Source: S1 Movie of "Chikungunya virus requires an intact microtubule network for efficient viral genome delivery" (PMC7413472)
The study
The authors follow single CHIKV particles during entry into cultured BS-C-1 cells (green monkey kidney epithelial cells) by live epifluorescence microscopy at 37°C, and test the role of the microtubule network using the depolymerizing drug nocodazole.

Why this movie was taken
It is one of several example trajectories of single particles; this one is from cells without nocodazole. The virus membrane is labelled with the lipophilic dye DiD, largely self-quenched; a sudden rise in fluorescence would report mixing of viral and cell membranes (hemifusion). The red signal is presumably DiD; the paper does not state its display colour. The thin line is the computed track of the particle, colour-coded for time from purple (start) to red (end), and already drawn in the first frame. Single panel, cell outline not shown. Recorded at 1 frame per s, played at 15 frames per s; clock and colour code at lower right run from 0:00:00 to 0:05:00. No scale bar visible.

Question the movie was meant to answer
How does a single virus particle move over time, and does its fluorescence change, and if so when and where?

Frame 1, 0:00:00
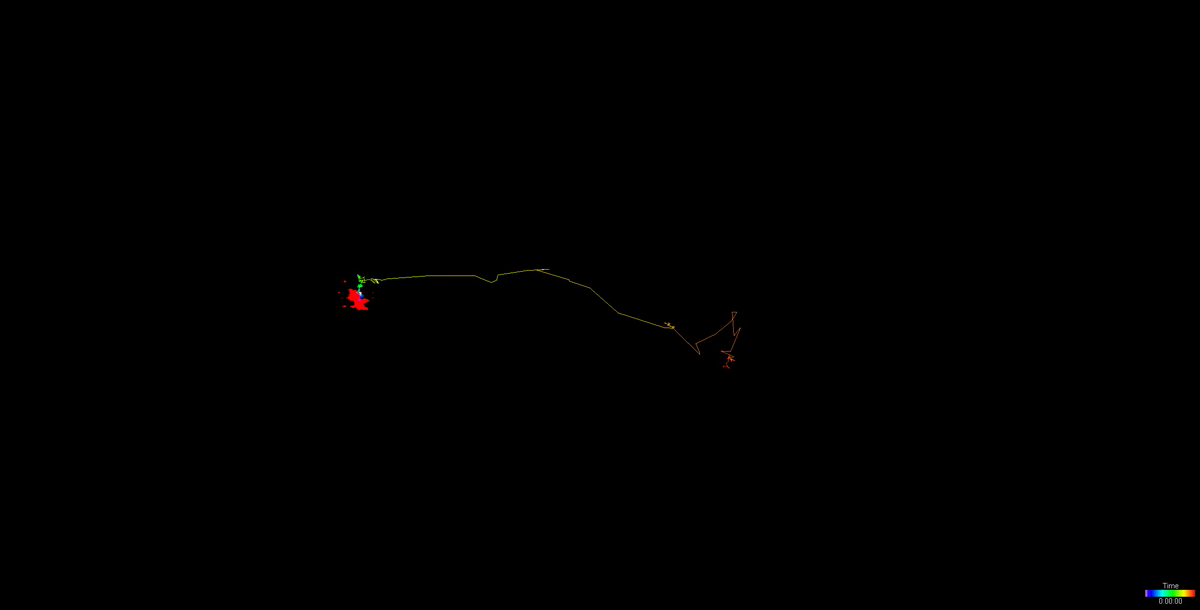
The system is one chikungunya virus particle entering a kidney epithelial cell. The virion is a roughly 70 nm enveloped particle whose E2 glycoprotein binds the cell and whose E1 drives membrane fusion. From other work, the virus enters BS-C-1 cells mainly by clathrin-mediated endocytosis, and acid in the early endosome triggers E1 to merge viral and endosomal membranes, releasing the nucleocapsid. Endosomes can be hauled along microtubules by dynein and kinesin, so fast directed movement would suggest motor-driven transport of a vesicle carrying the virus. DiD is packed densely enough in the envelope to quench itself; hemifusion would dilute it into the target membrane and brighten it suddenly. With microtubules intact here, the experiment asks whether such transport occurs and where any fusion falls relative to it.

At time zero the virion sits at the start of its track as a small, ragged DiD spot, with no earlier frame to show whether it is dim or bright. The precomputed path predicts a long confined phase, then a long, mostly one-way run, a brief halt, zigzags and renewed confinement. Whether the virion is now on the surface, in a coated pit or already in an endosome cannot be told, because neither the plasma membrane nor endosomes are marked.

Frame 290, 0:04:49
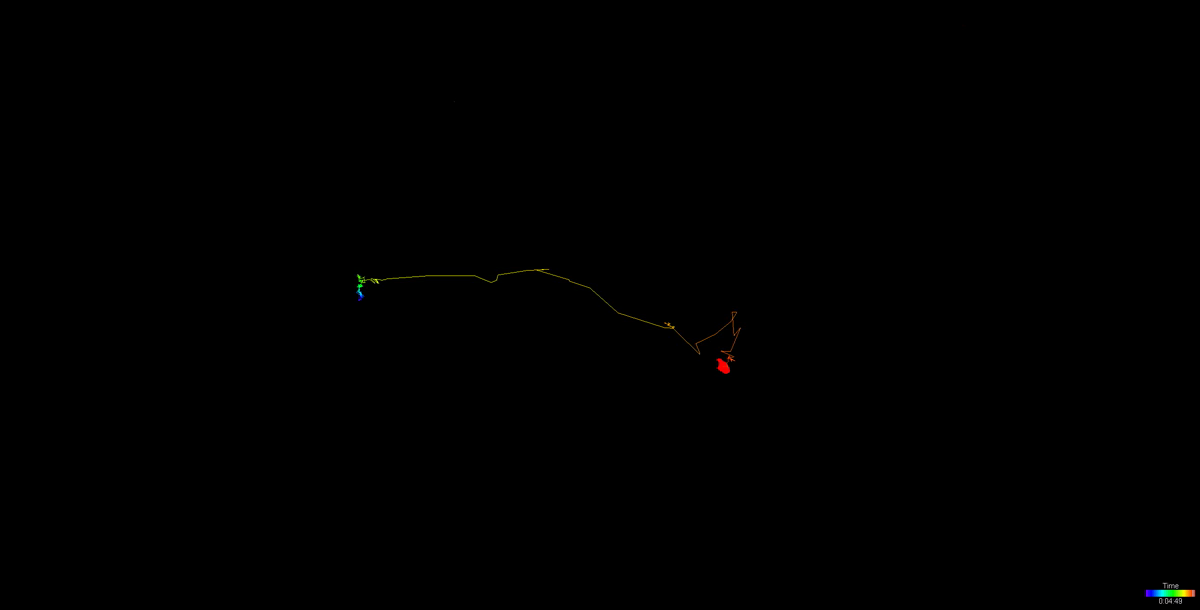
The virion has been carried far from where it waited. For about three and a half minutes it stayed near its starting point, drifting by less than two spot widths. It then edged away and, from about 3:52 to 4:06, ran almost one way for 14 seconds with one brief backstep. It halted until 4:19, zigzagged until about 4:34 and has stayed confined since. A long wait followed by fast directed steps is hard to explain by diffusion. It fits a virus-containing endosome hauled along microtubules; in these same cells a population of early endosomes is known to move on microtubules (PMC2592694). The halt and zigzags probably reflect motor detachment, opposing motors or filament switches.

The envelope has probably not yet hemifused. Its DiD signal stays weak and flickers near the limit of display: it drops abruptly at 0:55, flares for only a second or two at 1:08, almost vanishes from about 2:13 to 3:10, and returns before and during the run. At 4:49 the spot is smaller than at the start. Movement in and out of focus explains such fading and recovery better than fusion, because hemifusion should leave a lasting rise and none occurs before, during or after the run up to this point.

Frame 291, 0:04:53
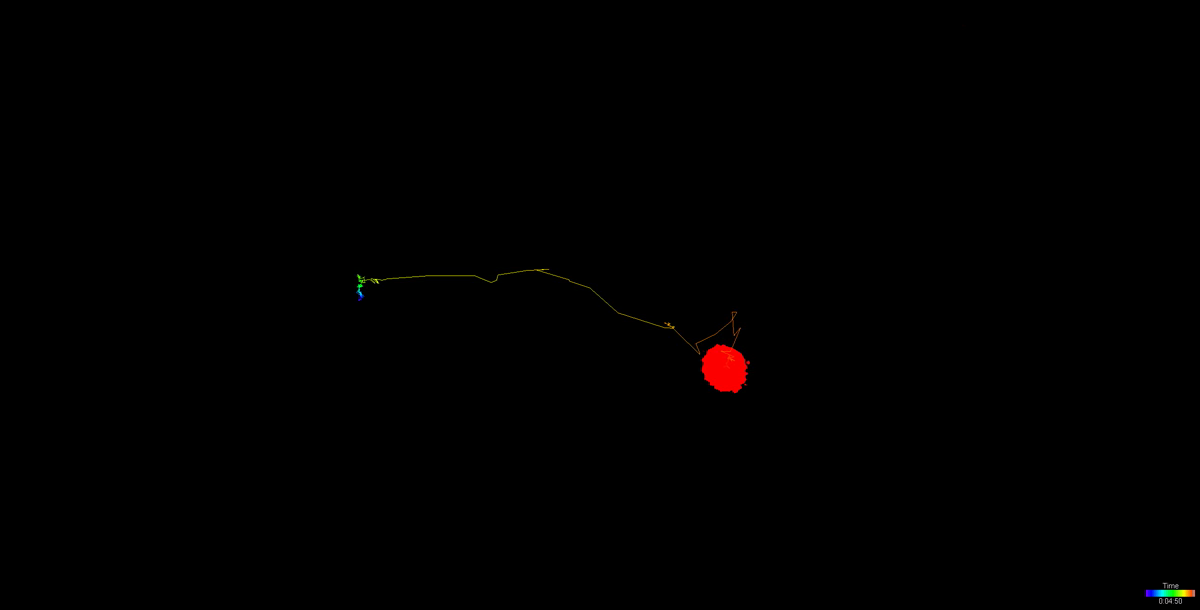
The virus has now most likely hemifused with the membrane around it. Between 0:04:49 and 0:04:50 on the frame's own clock, the area of DiD signal grows about thirteenfold without the particle leaving its spot. This is the abrupt dequenching expected when E1, probably triggered by endosomal acid, joins the outer lipid leaflets and DiD dilutes into the larger membrane. Lipid diffusion can spread dye over a small endosome in about a second. The saturated display makes a brighter point look wider, so the disc is not the endosome's real size.

A return to focus is less likely, because the signal is over three times the area of the brief, ragged flare at 1:08 and forms a compact disc. A second virion is also unlikely: none is seen approaching, although the display would hide a dim one.

Fusion thus comes about 44 seconds after the long run and 16 seconds into the final confined phase. That order fits transport before fusion but does not show that fusion requires it; in the study's companion recordings, particles in nocodazole-treated cells brighten in the same abrupt way. DiD also cannot show whether a pore opened or the nucleocapsid escaped.

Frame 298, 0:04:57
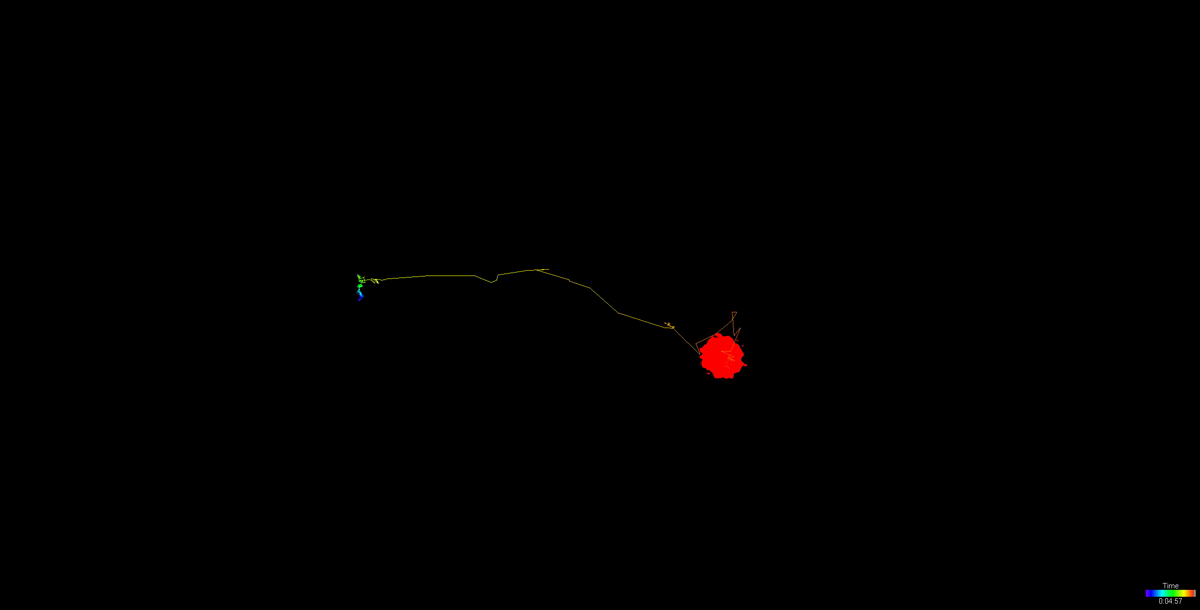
The hemifused compartment keeps its dye and stays in the final confined region. For about seven seconds on the frame's own clock (0:04:50 to 0:04:57), the DiD signal holds near its new size, varying by about a tenth until it dips by roughly a sixth in the last second. Most of the dequenching seen so far therefore came within the first second. A sustained step supports hemifusion over a brief focus change, although the saturated display hides what happens at the centre.

The dye also stays in one compact body. Had the virion fused at the plasma membrane, DiD would probably have spread outward and then faded below view over these seconds, and the edge shows neither. Retention therefore favours a small closed compartment, probably an endosome.

That compartment jitters in place, by about a tenth of the signal's width or less, then shifts by about a quarter of the width back toward the zigzags in the last second. This is small beside the earlier run, so it may be a brief motor pull, drift in crowded cytoplasm or a slight shift of cell or stage, which the accompanying dip in signal would also fit. Fusion is not followed here by a renewed long run.

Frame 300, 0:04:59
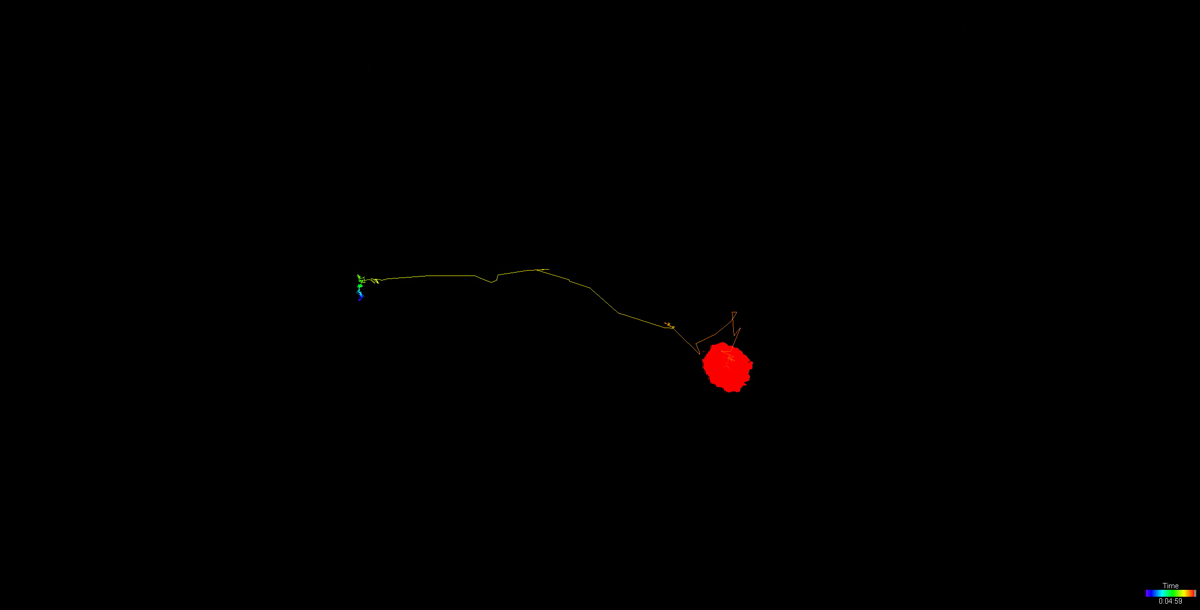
The hemifused compartment returns to where it was and stays confined, still holding its dye. Over two seconds, in two steps of similar length, it moves about a quarter of the DiD signal's width and so reverses the excursion seen at 4:57. The two steps point in clearly different directions, and the compartment ends almost exactly where the dye first brightened at 4:50. It has therefore made almost no net progress in nine seconds. This fits a small endosome rattling in crowded cytoplasm or loosely tethered, rather than one being hauled along a microtubule. A small wobble of the cell or stage could produce the same out-and-back movement.

The DiD signal also recovers, its area growing by about a fifth to regain the size it had before the dip at 4:57. Dip and recovery accompany the movement out and back, so a slight focus change is a simpler explanation than further dequenching. The step gained at hemifusion is kept for nine seconds, with nothing to show whether a pore has opened or the nucleocapsid has been released.

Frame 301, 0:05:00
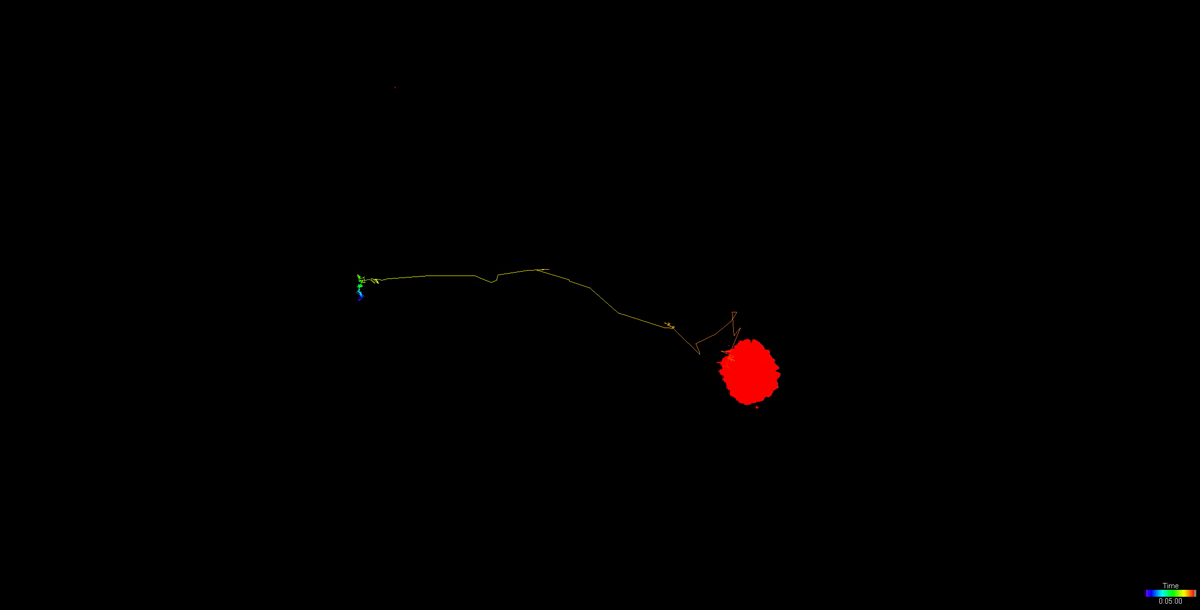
The hemifused compartment makes its longest displacement since probable fusion and brightens again as the recording ends. In one second it moves nearly half the previous DiD signal's width, about twice the excursion at 4:57, roughly along the overall heading of the earlier run and at close to that run's average pace. Its trailing edge advances too, so this is not just spread of signal, and it leaves the small region where it had rattled since 4:50. A motor pull on an endosome is plausible, but one step cannot establish resumed transport, and without a fixed landmark a cell or stage shift remains possible.

The DiD area grows by about 60%, well beyond the earlier flicker. The signal is longest across the direction of travel, which argues against motion blur. Further dequenching as dye dilutes, perhaps after the endosome merged with another, or a focus change could explain it. If it is dequenching, lipid mixing was not complete in the first second. The recording stops here, so whether the rise or the movement lasts is unknown.

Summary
A chikungunya virion enters an epithelial cell with DiD packed densely enough in its envelope to quench itself. From other work, clathrin-mediated uptake delivers most fusing virions to endosomes in these cells, where acid triggers E1 to merge the membranes (PMC4517121).

Here the particle stayed near its start for about three and a half minutes, drifting less than two spot widths. From about 3:52 to 4:06 it made a long, mostly one-way run, then halted until 4:19, zigzagged and became confined again at about 4:34. A motor-driven endosome on microtubules explains this better than diffusion, although neither structure was labelled.

Until 4:49 the DiD spot stayed weak, with dimming and one brief flare but no lasting rise. By 4:50 its area was about thirteenfold larger in the same place, most likely because hemifusion diluted DiD into the surrounding membrane. The signal persisted in one body, which rattled in place: it shifted by a quarter of its width at 4:57 and was back by 4:59. At 5:00 it moved farther and grew by about 60%. Pore opening and nucleocapsid release cannot be seen with this dye.

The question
The movie answers this clearly for movement and for when and where the fluorescence rose, and partly for mechanism. The virion waited, ran far in one main direction, zigzagged and became confined again; the moving spot follows the drawn track, although it fades from view for seconds at a time. The abrupt DiD rise falls between 4:49 and 4:50, about 44 seconds after the run and 16 seconds into the final confined phase, and persists to the end. Hemifusion is the best reading, but saturation prevents measuring the increase, and the compartment is unidentified. Transport came before fusion here, which does not make it a requirement. The companion recordings show a similar abrupt rise in an untreated particle that stayed in a small area and in two particles from nocodazole-treated cells, so neither a long run nor, if the drug worked fully there, intact microtubules seem essential for hemifusion. Single examples give no rates.

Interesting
1. The virion waited for more than three minutes before its run. It may have been on the surface, in a coated pit or in an endosome not yet coupled to motors. The wait is well supported, its cause unknown. Imaging labelled clathrin and Rab5 with the virus would separate these stages.

2. The particle halted and zigzagged before its final confinement and probable fusion. Opposing motors or filament switching could cause this, perhaps as the endosome reached a crowded region where it matured. The order is clear; a causal link is speculative, and fusion without a long run in a companion recording weakens it. Labelled microtubules, dynein inhibition and a pH-sensitive virus label could test it across many particles.

3. The DiD-bearing compartment shifted and its signal expanded again at 5:00, beyond the end of the drawn track. Endosome–endosome fusion or further dequenching is possible, but so are refocusing and a cell or stage shift; confidence is low. Longer, unsaturated three-dimensional recordings with an endosome marker and fixed fiducial beads would distinguish them.

